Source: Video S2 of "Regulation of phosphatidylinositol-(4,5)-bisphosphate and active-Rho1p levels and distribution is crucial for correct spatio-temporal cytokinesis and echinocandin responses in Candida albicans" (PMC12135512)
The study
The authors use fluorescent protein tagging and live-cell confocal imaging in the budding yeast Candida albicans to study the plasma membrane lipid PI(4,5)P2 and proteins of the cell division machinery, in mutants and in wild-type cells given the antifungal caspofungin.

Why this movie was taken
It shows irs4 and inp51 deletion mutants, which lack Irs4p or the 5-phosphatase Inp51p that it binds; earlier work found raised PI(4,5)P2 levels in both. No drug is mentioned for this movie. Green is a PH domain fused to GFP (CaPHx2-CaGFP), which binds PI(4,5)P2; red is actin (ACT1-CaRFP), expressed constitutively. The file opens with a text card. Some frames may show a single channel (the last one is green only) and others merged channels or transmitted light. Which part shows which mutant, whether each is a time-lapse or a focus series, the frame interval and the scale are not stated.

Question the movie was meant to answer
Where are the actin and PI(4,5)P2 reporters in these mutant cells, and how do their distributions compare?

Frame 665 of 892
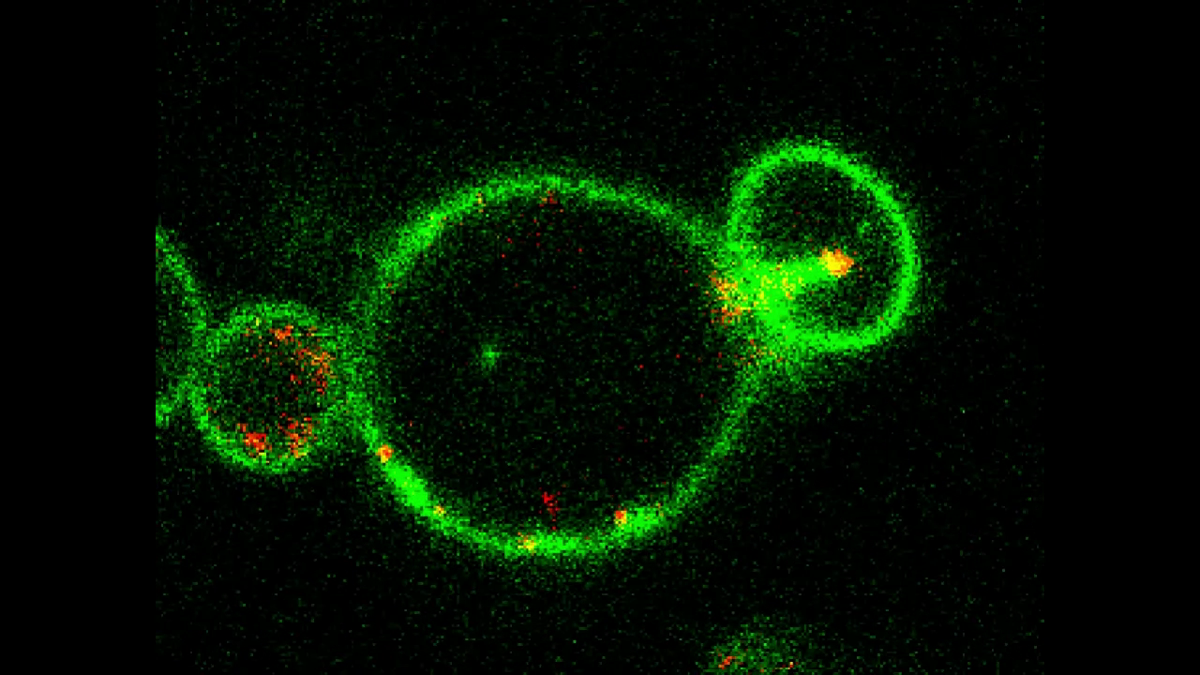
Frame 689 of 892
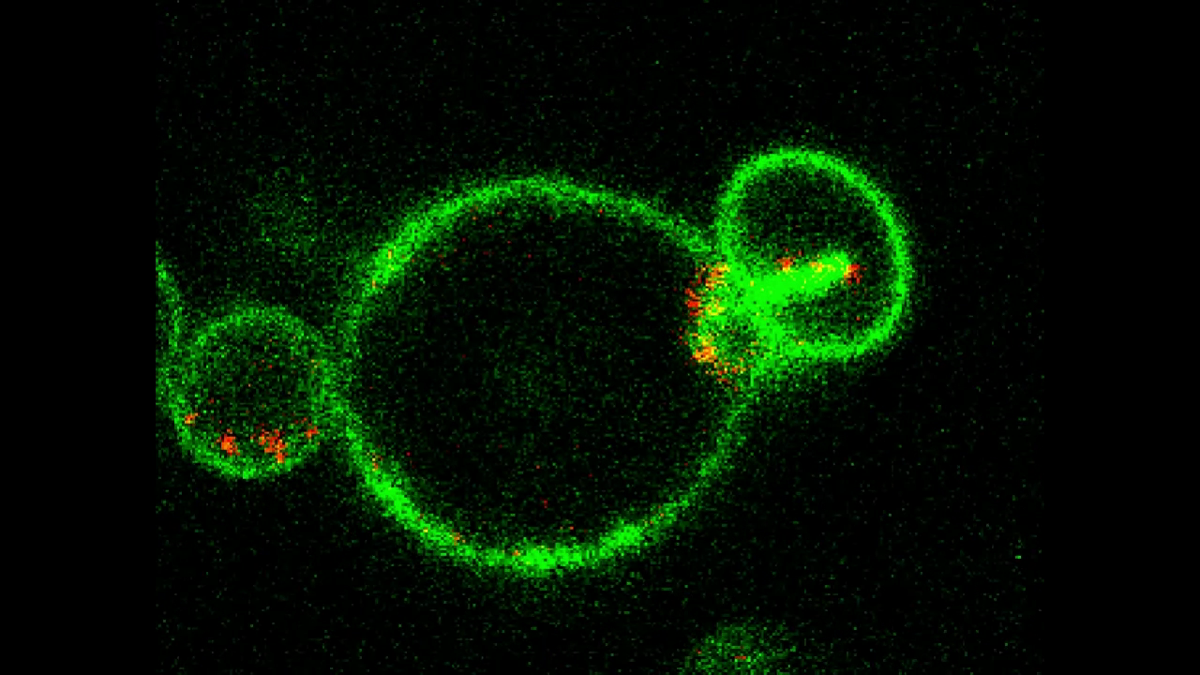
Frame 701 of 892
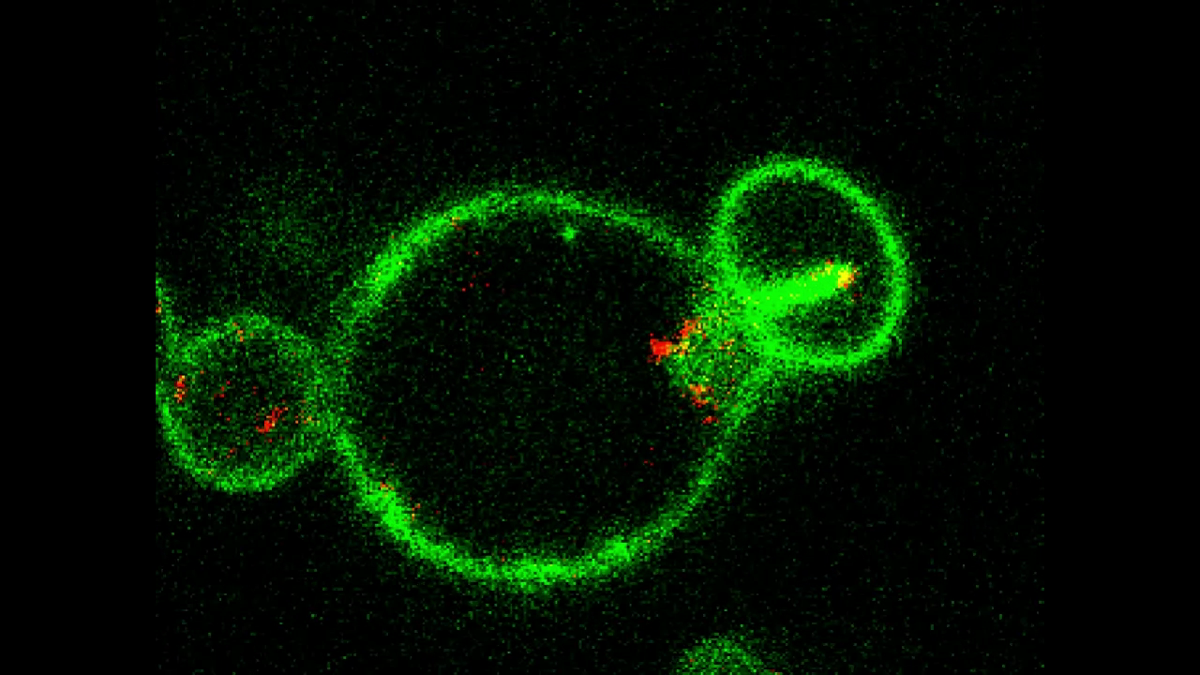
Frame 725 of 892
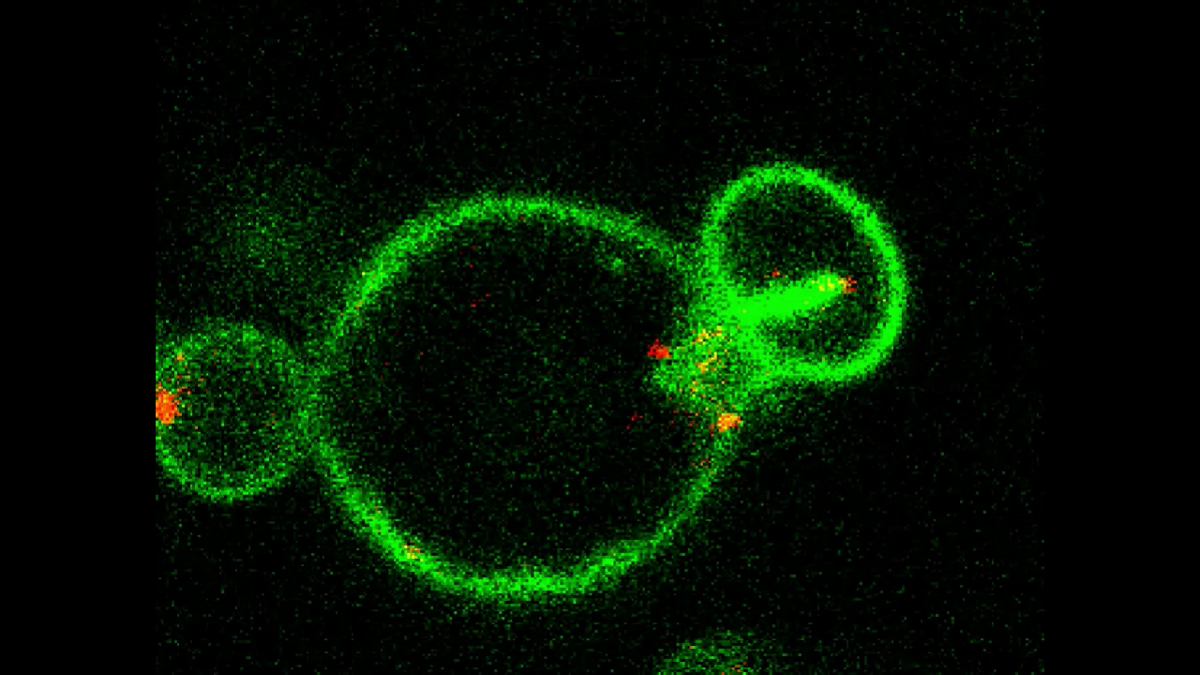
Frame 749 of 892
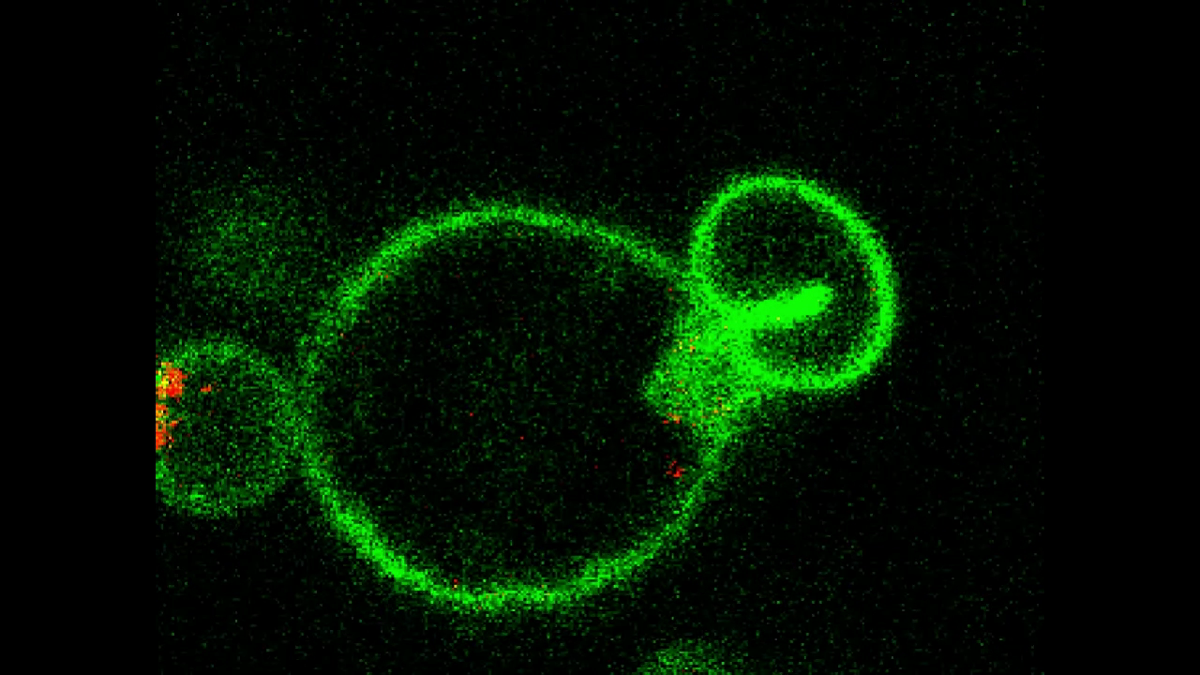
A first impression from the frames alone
Neck membrane extends along the mother-bud axis, into both cells, instead of across the neck. Seen: the PI(4,5)P2-rich finger points into the bud within roughly 10-15 degrees of the line joining the mother and bud centres. The later wedge points the opposite way into the mother, roughly in line with it. Known: a yeast primary septum normally closes across this axis, and S. cerevisiae mutants lacking several inositol 5-phosphatases have deep plasma membrane invaginations and thickened wall. Inference: septum-building machinery may have been turned about 90 degrees, giving one continuous sheet or plug seen edge-on in the bud and obliquely in the mother. The notes treat the finger and wedge as two folds and do not consider a misoriented division plane.

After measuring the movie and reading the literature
Membrane finger grows after neck looks closed
In one dividing mutant yeast cell (1 of 1 necks measured in this clip), a lipid- and actin-rich finger grows into the bud nearly along the mother-bud axis and a fainter wedge appears off to one side in the mother, but only after a membrane signal has built up across the neck, so the movie does not show a division wall turned by 90 degrees.

The tests that would settle this question, a wall stain, electron microscopy, a 3D stack and angles in many necks, cannot be run on this movie. What follows rests on one neck, plus one other measured finger.

When a budding yeast divides, an actomyosin ring closes across the neck and a septum is laid down behind it. The first reader saw, in an irs4 or inp51 mutant, membrane running along the mother-bud axis and proposed that the septum had been turned by 90 degrees.

The finger is real. Part 2b contains 27 distinct images. From image 657 a bright PI(4,5)P2-rich finger grows into the bud with actin at its tip. From 681 it lies 8-16 degrees from the line joining the fitted cell centres and reaches about 0.7 of the bud diameter; the angle is robust to threshold.

Two parts of the claim fail. First, membrane does not extend along the axis instead of across the neck. Over 573-621, before the finger exists, signal on the neck-facing side of the bud rises from 0.36 to 0.98 of the side wall, and its weakest point from 0.18 to 0.74. The fitted bud radius is steady until a jump at 633, so refocusing is unlikely to explain it all. Neck actin is clear by 633. Against this, the weakest point later sits at 0.51-0.75, so an incomplete closure is possible. Second, the wedge is not in line with the finger: it is first segmented at 693, is dim and diffuse, and makes a bend of 31-53 degrees with the back-extended finger.

Other movies fit misplaced ingrowth beside a transverse neck. In S1a a septin-marked band crosses the neck while a separate finger rises from the bud wall at 50-70 degrees to the axis (mask set by hand). In S3c and S7 Myo1 sits at the neck before the patch swells into one cell. Neck-side ingrowth is clear in 3 of 5 other movies and probable in S5; axial alignment in 0 of 1 finger measured; a clear two-sided form in 0 of 5.

The best explanation is a late, cytokinesis-linked ingrowth from a transversely closed or closing neck. Incomplete closure with overgrowth is the main rival; a rotated septum is unlikely. Mechanism is untested.

The source paper reports that 83-84% of patches arise during or near cytokinesis, with actin and myosin, and labels this clip a striking defect. In what I read it gives no direction or two-sided structure. Earlier papers, not opened, are described as showing septum-like invaginations. What remains is one cell's order of events, not evidence for a turned division plane.

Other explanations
(1) Septum machinery turned about 90 deg, one continuous axial sheet (about 7%). For: finger within 8-16 deg of the axis, actin at its tip, Myo1, septins and active Rho1 reported in such patches; the wedge is only 20 deg off axis in one late image. Against: across-neck signal first and persistent; finger and wedge not collinear; the S1a finger is 50-70 deg off axis. (2) Transverse closure starts but is incomplete, and leftover ring/septum material overgrows into both cells (about 17%). For: the neck arc minimum stays at 0.51-0.75 of the ring after 621, and material appears on both sides. Against: the dip could be blur or a sloping septum; continuity untested. (3) Focus drift reveals a pre-existing structure (about 6%). For: the bud radius jumps at 633 and the cell keeps drifting. Against: the finger lengthens progressively over 657-705 with bud radius 93-98 px, and actin moves with its tip.

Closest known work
Nearest opened: PMC12135512 (source): same reporters, patches at the time and place of cytokinesis, with actin, myosin and active Rho1; it does not, in the parts read, describe direction or a two-sided structure. PMC12173370 (review, opened by word search): irs4/inp51 patches linked to membrane invaginations and wall derangements, with septins and chitin; no geometry in the passages seen. PMC3421880 and PMC4879351 (earlier papers of the group, NOT opened; known from citations in a check and the source's own description): caspofungin-induced PI(4,5)P2/septin redistribution, septum-like invaginations, abnormal septation; either could show similar shapes. PMC4758748 and PMC4038553 (seen in search 39, NOT opened): general yeast cytokinesis. Left as possibly new: the order, in one cell, of across-neck signal, then daughter finger, then mother wedge.

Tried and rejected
A whole-bud segmentation of the finger was contaminated by the neck band (59 to 12 deg), so a smaller inner mask was used; before 657 that mask picks up the band itself (about 74-89 deg), so those values are not finger angles. The wedge direction depends on its origin, so two origins were used; both are off axis. Colocalization not quantified because green is clipped. S6 and part 2a viewed but give no unambiguous neck event for an angle. An angle distribution over many necks and the two older group papers were not done within the call limit.

